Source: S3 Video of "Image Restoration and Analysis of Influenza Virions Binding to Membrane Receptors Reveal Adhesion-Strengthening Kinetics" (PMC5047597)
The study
The authors film single influenza X31 (H3N2) virions at supported lipid bilayers, which mimic the host membrane and carry one glycolipid at a time (aGM1, GM1, GM3 or GD1a), to compare how virions bind and leave. They also develop software to clean up noisy movies.

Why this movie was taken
It is the GM3 case. GM3 is a glycolipid with a terminal α2,3-linked sialic acid, present at 1 mol % in a bilayer of POPC with 1% POPG, on glass in a microfluidic channel. There are no cells. Virions are labelled in their envelope with the lipophilic dye R18 and appear as white spots. TIRF microscopy (100x, 561 nm) lights only about 100 nm above the glass. Single panel, original images without restoration. Flow was stopped; recording began about 1 min after virus loading, at 25°C and pH 7. One frame per second (100 ms exposure), first 300 s. Field about 82 µm across, about 0.16 µm per pixel.

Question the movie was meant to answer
Do virions bind to a GM3 bilayer, how often, and how do individual spots behave over time?

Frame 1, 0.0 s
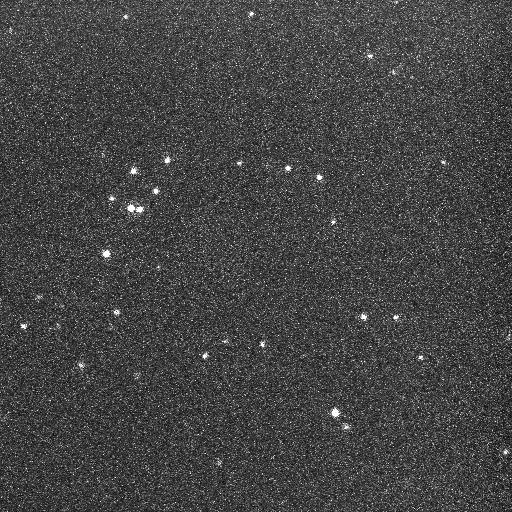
The system is influenza X31 meeting one candidate receptor in isolation. Each virion is an enveloped particle studded with hemagglutinin (HA), which binds sialic acid, and neuraminidase (NA), which cleaves it off. From other work, a single HA-sialic acid bond is weak (millimolar; PMC4358285), so a virion holds on by engaging many mobile glycolipids at once, while NA can erode those contacts. Here the only sialic acid is the α2,3-linked one on GM3, sparse and on a short headgroup close to the membrane. X31 is known to prefer α2,6 linkages, although single-bond strengths for the two linkages appear similar (PMC8421089), so binding may be modest. At pH 7, HA should not be triggered to fuse, so the movie mainly probes arrival, residence, movement and release.

About a minute after loading, some virions are already at the bilayer: roughly 30 R18-labelled particles lie scattered across the field, leaving most of the membrane empty. Most are compact during the 100 ms exposure, whereas a freely diffusing virion would probably smear, so many are likely held. One frame cannot prove this, nor separate GM3 binding from sticking to bilayer defects or glass. The wide brightness range probably reflects dye load, particle size, small aggregates or height above the glass. Two bright particles form a close pair about 1.5 µm apart, too far for virions of about 0.1 µm to be in contact.

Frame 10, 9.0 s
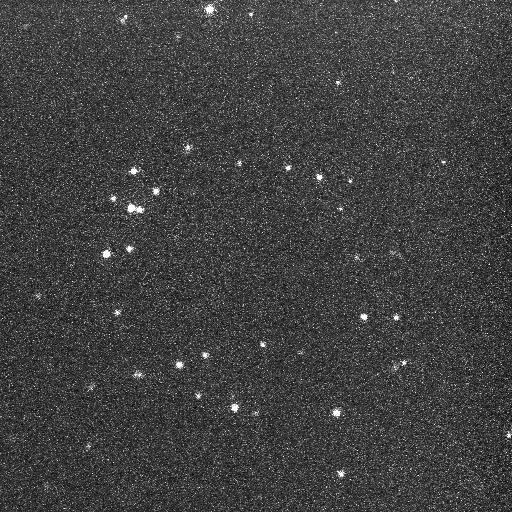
Virions are accumulating, because attachment already outpaces release: the visible number rises from about 30 to about 37. Some twenty-three, including the close pair, stay put for 9 s, which now supports real attachment, although immobility this complete could mean many GM3 contacts or sticking to a bilayer defect or the glass. Dim particles are among them, so a weak R18 signal does not mark a virion as free.

Four newcomers, one very bright, dock by 4 s and remain. Two others let go. One at the far left holds through 4 s and is gone at 5 s. One beside the pair's cluster holds until 7 s, is dimmer and slightly displaced at 8 s, and probably is the particle about 4 µm away at 9 s. This fits weak contacts breaking until the virion is free, perhaps helped by NA, which the movie cannot show.

Many faint particles appear only briefly, as expected for free virions passing the membrane. Some compact ones were also brief, so compactness alone was a weak sign of binding.

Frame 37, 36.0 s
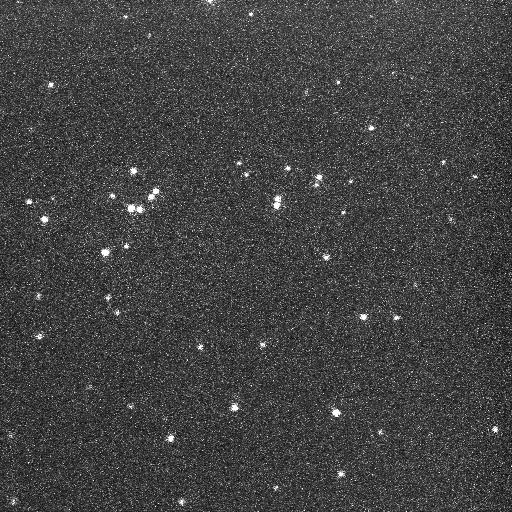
GM3-bilayer attachment is clearly gaining on release: virions held for seconds or longer rise from about thirty to the high forties. About twenty-four from 9 s, including the close pair, are still in place, and at least seven newcomers have docked and held for 9 s or more. Release continues: one bright virion leaves within 5 s, and another docks by 14 s and is gone by 22 s.

Some attached virions also move while their neighbours stay fixed. One near the lower cluster sits still until 20 s, shifts about 1.8 µm in the next second, then stays there. Another near the field's edge wanders about 3 µm between 9 and 17 s, rests until 31 s, then moves again. Its steps are mostly below 1.5 µm per second, against roughly 4 µm expected for a free virion, so it probably remains tethered while weak HA–GM3 contacts break and remake. This argues against permanent glass sticking for these particles, though the single jump could include brief detachment and recapture.

Three newcomers settle within 2 µm of a seated virion, against one or two expected by chance, too few to show a stickier patch.

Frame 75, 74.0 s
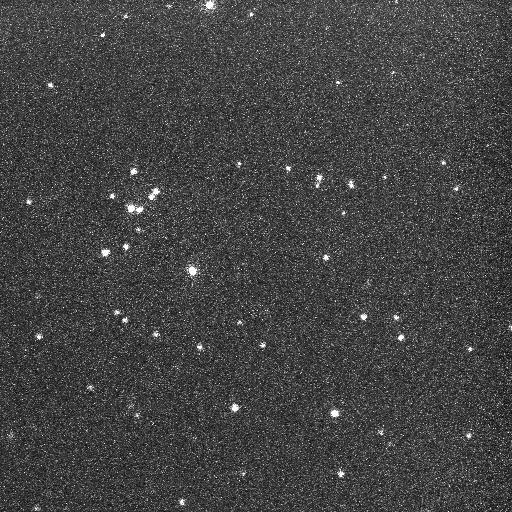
GM3-bilayer attachment still gains on release, but more slowly. Held virions rise from about forty-seven to the high fifties while the total in view barely changes, because brief visitors have gone as lasting ones arrived. About thirty-six, including the close pair, stay in place throughout. At least six newcomers dock by 60 s and hold. Bright particles let go too: both members of a close pair near mid-field are gone by 42 s, and another holds through 55 s and is lost by 61 s. Brightness is thus a poor guide to grip, probably because contacts depend on the HA and GM3 in reach rather than dye load.

Other virions keep changing grip. One moves from 2.9 to about 1.1 µm from a seated neighbour by 49 s, is on its far side by 51 s, then settles from 59 s. The edge wanderer from the last interval keeps moving in steps, rests from 53 to 68 s, then shifts again. Followed second by second it is one virion, which fits HA–GM3 contacts breaking and reforming.

A very bright particle, possibly an aggregate, arrives at 72 s.

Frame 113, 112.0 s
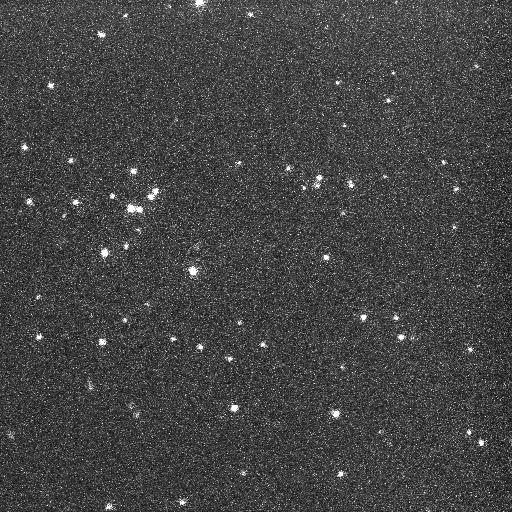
GM3-bilayer attachment keeps gaining on release: held virions rise from the high fifties to about seventy. About fifty, including the close pair, keep their places for all 38 s. At least six newcomers dock by 99 s and hold for 13 s or more, and others are seated from 106 s. With flow stopped, diffusion probably keeps delivering virions, while those already held rarely leave. One clear loss is half of a close pair, which goes just after 100 s while its neighbour 2 µm away stays. The long-lived group could have many HA–GM3 contacts or be stuck to defects; the frames cannot separate these.

Several particles still search before settling. One virion shifts about 3.5 µm by 80 s and a further 2.7 µm by 85 s, then stays fixed. The wanderer near the field's edge also settles from about 85 s, after more than a minute of moving and pausing. The very bright one at another edge shifts about 1.6 µm by 87 s, then holds, so even a likely aggregate can be weakly anchored at first.

Only one lasting newcomer settles within 2 µm of a seated virion, no more than chance would give.

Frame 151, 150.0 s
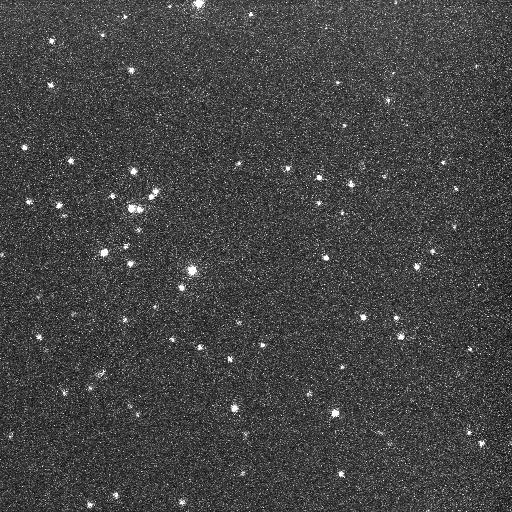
GM3-bilayer attachment still outpaces release, with held virions rising from about seventy to eighty, and most do not let go: nearly seventy, including the close pair, keep their places for all 38 s. At least five newcomers dock by 127 s and hold. Release is again independent of brightness: one bright virion, docked at 106 s, leaves after 115 s.

Between held and free, some virions keep searching. One of a close pair near mid-field, still since 46 s, leaves its partner at 124 s. It then ranges over several micrometres, mostly less than 1 µm per second, and rests about 4 µm from its partner from 140 s. It is seen in every second, so replacement is unlikely. A free virion should move about 4 µm in a second, so this one probably stays tethered by a few HA–GM3 contacts that keep breaking and reforming.

Another bright virion shifts about 2 µm between rests from 134 s. A virion steady from 102 to 149 s is probably the one 2.7 µm away at 150 s, so tens of seconds of stillness need not mean permanent sticking.

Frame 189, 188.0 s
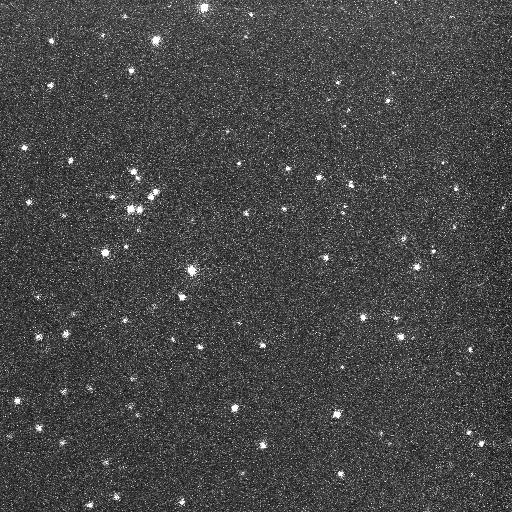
GM3-bilayer attachment still outpaces release modestly, though the gain is mainly in dimmer virions while the bright population hardly changes. Held virions rise from about eighty to ninety, and some seventy-five, including the close pair, stay throughout. Three newcomers, one very bright, dock by 156 s. One bright virion seated at 150 s is gone at 151 s and another by 163 s. A bright particle seen at 175 and 182 s has left by 188 s, another brief stay despite strong signal.

The clearest change is virions moving without letting go. The virion that had left its partner stays put until 152 s, then walks on across several micrometres, pausing at 163–167 and 186–191 s. It appears in every second, mostly moving less than 1.5 µm, so it has changed place rather than been lost. Another, beside the brightest mid-field particle, advances about 0.7 µm by 156 s, pauses, advances as far again at 164 s, then stops. Steady brightness and short steps fit partial renewal of HA–GM3 contacts, perhaps with NA cutting some. The very bright particle at the field's edge shifts about 1.3 µm, mostly after 175 s, so it was only paused.

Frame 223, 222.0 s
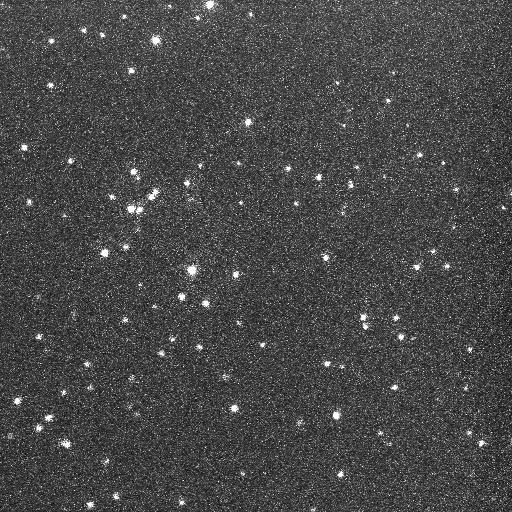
GM3-bilayer attachment outpaces release most strongly here: held virions rise from about ninety to nearly 110. About two dozen new stays of 9 s or more begin, a few of them by virions changing place, and only about nine end. Most seated particles, including the close pair, keep their grip. Such uneven gains are expected when few virions arrive at random. Saturation of GM3 sites looks unlikely.

Capture itself may be visible: one virion is smeared over about 2 µm at 211 s, as free diffusion during one exposure would produce, and a compact particle sits within about 1 µm from 212 s. Also at 211 s, a dim seated virion's site brightens, probably as a second lands too close to resolve. Other bright particles appear in only one sampled frame, so many encounters probably fail to build enough HA–GM3 contacts.

Weakly held virions still shift. The walker near mid-field takes further steps until 204 s, then holds without moving from 205 s, so the same virion can pass from mobile to firmly held. The very bright edge particle creeps about 1.2 µm. Newcomers settle close to seated virions no more often than chance predicts.

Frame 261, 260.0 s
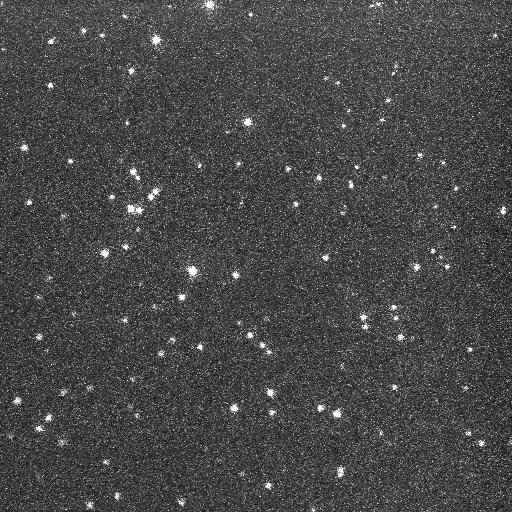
GM3-bilayer attachment gains again, then slows: held virions rise from about 109 to 118 by 240 s and stay near that number to 260 s. Bright visitors turn over at first. One leaves after 230 s, and a site that had brightened at 211 s dims back at 229 s, probably because one of two unresolved virions left. Four newcomers then settle between 237 and 247 s and hold, and more follow by 254 s. Most seated virions, including the close pair, keep their grip, so the bilayer still has binding sites to offer.

Capture after a search is possibly visible mid-field: a bright virion at 241 s is about 2 µm away from 242 to 249 s, and a similar one rests some 6 µm farther on from 251 s. A second bright particle is present at 251 s, so their identity is uncertain. A bright particle at the field's edge instead holds still from 230 to 240 s, shifts about 1.6 µm in a second and is gone at 242 s, as if its HA–GM3 contacts failed together.

Five arrivals end within 2 µm of seated virions, about the number chance predicts at this density, so they do not indicate stickier patches.

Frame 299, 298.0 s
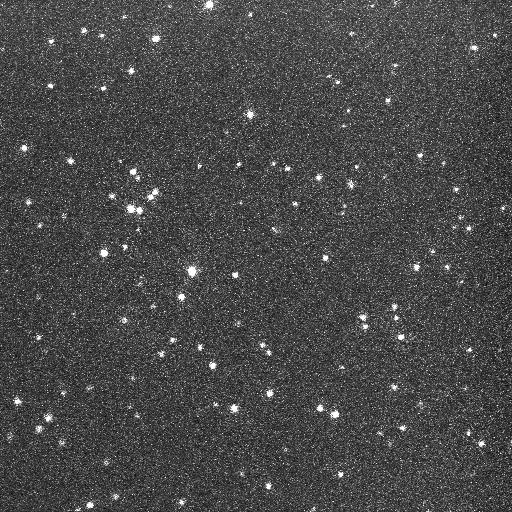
GM3-bilayer attachment and release are now close to even, with held virions near 120, and the virions still differ widely in grip. Most seated ones, including the close pair, hold throughout. By 266 s one member of each of two close pairs has gone. New virions dock by 279 and 285 s and hold, but another, seated from 269 to 279 s, is gone by 285 s.

Release is visible at the end of a row of three: a bright virion holds through 285 s and is gone at 286 s. A similar bright particle then appears 2 to 6 µm from the site in some seconds, jumping several micrometres at a time, and is not seen there after 292 s. Such jumps suit a virion freed from its contacts and diffusing near the membrane, though it could be a different one. The brightest upper mid-field particle instead slips about 1.6 µm by 273 s, then regains its hold. Both fit HA–GM3 contacts failing faster than they re-form, then sometimes recovering.

Over five minutes the visible population has roughly tripled, so virions do bind here; this movie alone cannot show how much is GM3-specific.

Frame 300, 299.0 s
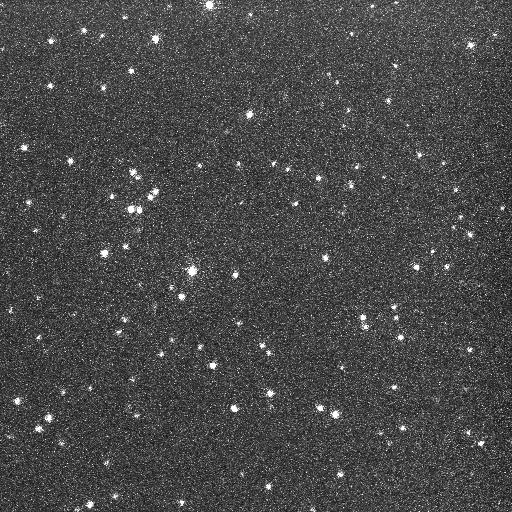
Over this single second the held virions stay held, while a few weakly attached ones slide without visibly letting go. The close pair, the brightest mid-field virion and most others do not move. Three compact particles shift: a bright one near the upper right by about 0.7 µm, and two dimmer ones, near opposite sides of the field, by about 1 µm. A free 0.1 µm virion should diffuse roughly 4 µm in a second and smear during the exposure, so these probably remain tethered by a few HA–GM3 contacts, either dragging mobile GM3 through the bilayer or swapping contacts. Over one second, replacement is an unlikely explanation.

Several dim particles vanish, while others appear micrometres away. That fits free virions passing the membrane, but one frame cannot show whether any have docked. The bound population is essentially unchanged; a second is too short to judge attachment against release.

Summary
Influenza virions reach the GM3 bilayer by diffusion in still fluid. Each probably holds on through several weak HA–GM3 contacts, which NA may also cut, though the movie shows neither molecule. About 30 R18-labelled virions are clearly visible at 0 s and about 110 at 299 s. Those held for at least 5 s rise from about 23 to nearly 120. The gain is positive in every interval to 260 s, smaller at some times (near 36–50 s) and largest at 188–222 s, and it flattens after about 240 s as losses approach arrivals. The unevenness is no more than random arrival predicts.

Grip varied widely. Nineteen virions, including the close pair, kept their places to about 0.1 µm for nearly the whole movie. Of newcomers that stayed at least 5 s, about two in five left or shifted within 20 s, whereas most that lasted a minute lasted to the end. Long-lived virions dimmed only slightly, so bleaching does not explain the losses. Brightness did not predict staying. Some virions moved for tens of seconds while apparently still tethered, then settled (8–85 s, 124–205 s).

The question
Virions do bind to a GM3 bilayer. About 20 new stays of 9 s or more begin in most intervals of about 35 s, a few of them by virions changing place, while roughly 10 to 20 stays end. Individual spots fix in place, walk and pause, or leave (for example at 286 s). In the study's companion movies, the aGM1 bilayer, whose glycolipid lacks sialic acid, holds only about three to eight virions with no sustained rise, and the GM1 bilayer rises from about seven to twenty. If virus doses were equal, most attachment here depends on GM3. The GD1a bilayer is crowded with hundreds of virions from the start, so GM3 is an intermediate receptor. True off-rates cannot be given, because many stays outlast the movie and moves are sometimes hard to separate from losses.

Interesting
1. Nineteen virions hold still for nearly 299 s. Virions tethered only to mobile lipids should drift, and drift is known to slow as contacts increase (PMC8421089), so these have very many GM3 contacts or are stuck at defects or the glass. Few virions stick in the aGM1 movie, which argues against glass alone but does not exclude it. The immobility is certain; its cause is not. Test with sialidase-treated GM3 and bleaching recovery to check bilayer fluidity.

2. Unseated bright virions mostly move less than 1 µm in a second, far less than free diffusion. One leaves its partner at 124 s, walks with pauses, and is fixed from 205 s. In other work, on receptor-coated glass, influenza moves as HA exchanges receptors and NA aids the exchange (PMC5366856). Here receptor exchange, GM3 dragging and NA cutting are all possible. I am confident of tethered motion but unsure of NA's role. Test with an NA inhibitor and faster imaging.

3. GD1a holds far more virions than GM3, although both present a terminal α2,3-linked sialic acid at 1 mol %. GM3's short headgroup may leave its sialic acid harder for HA to reach, a guess that assumes equal virus dose. Local patches look unimportant within the GM3 bilayer: newcomers land within 2 µm of seated virions no more often than chance (17 of 173, about 22 expected). Test with GM3 on a longer spacer at a matched dose.

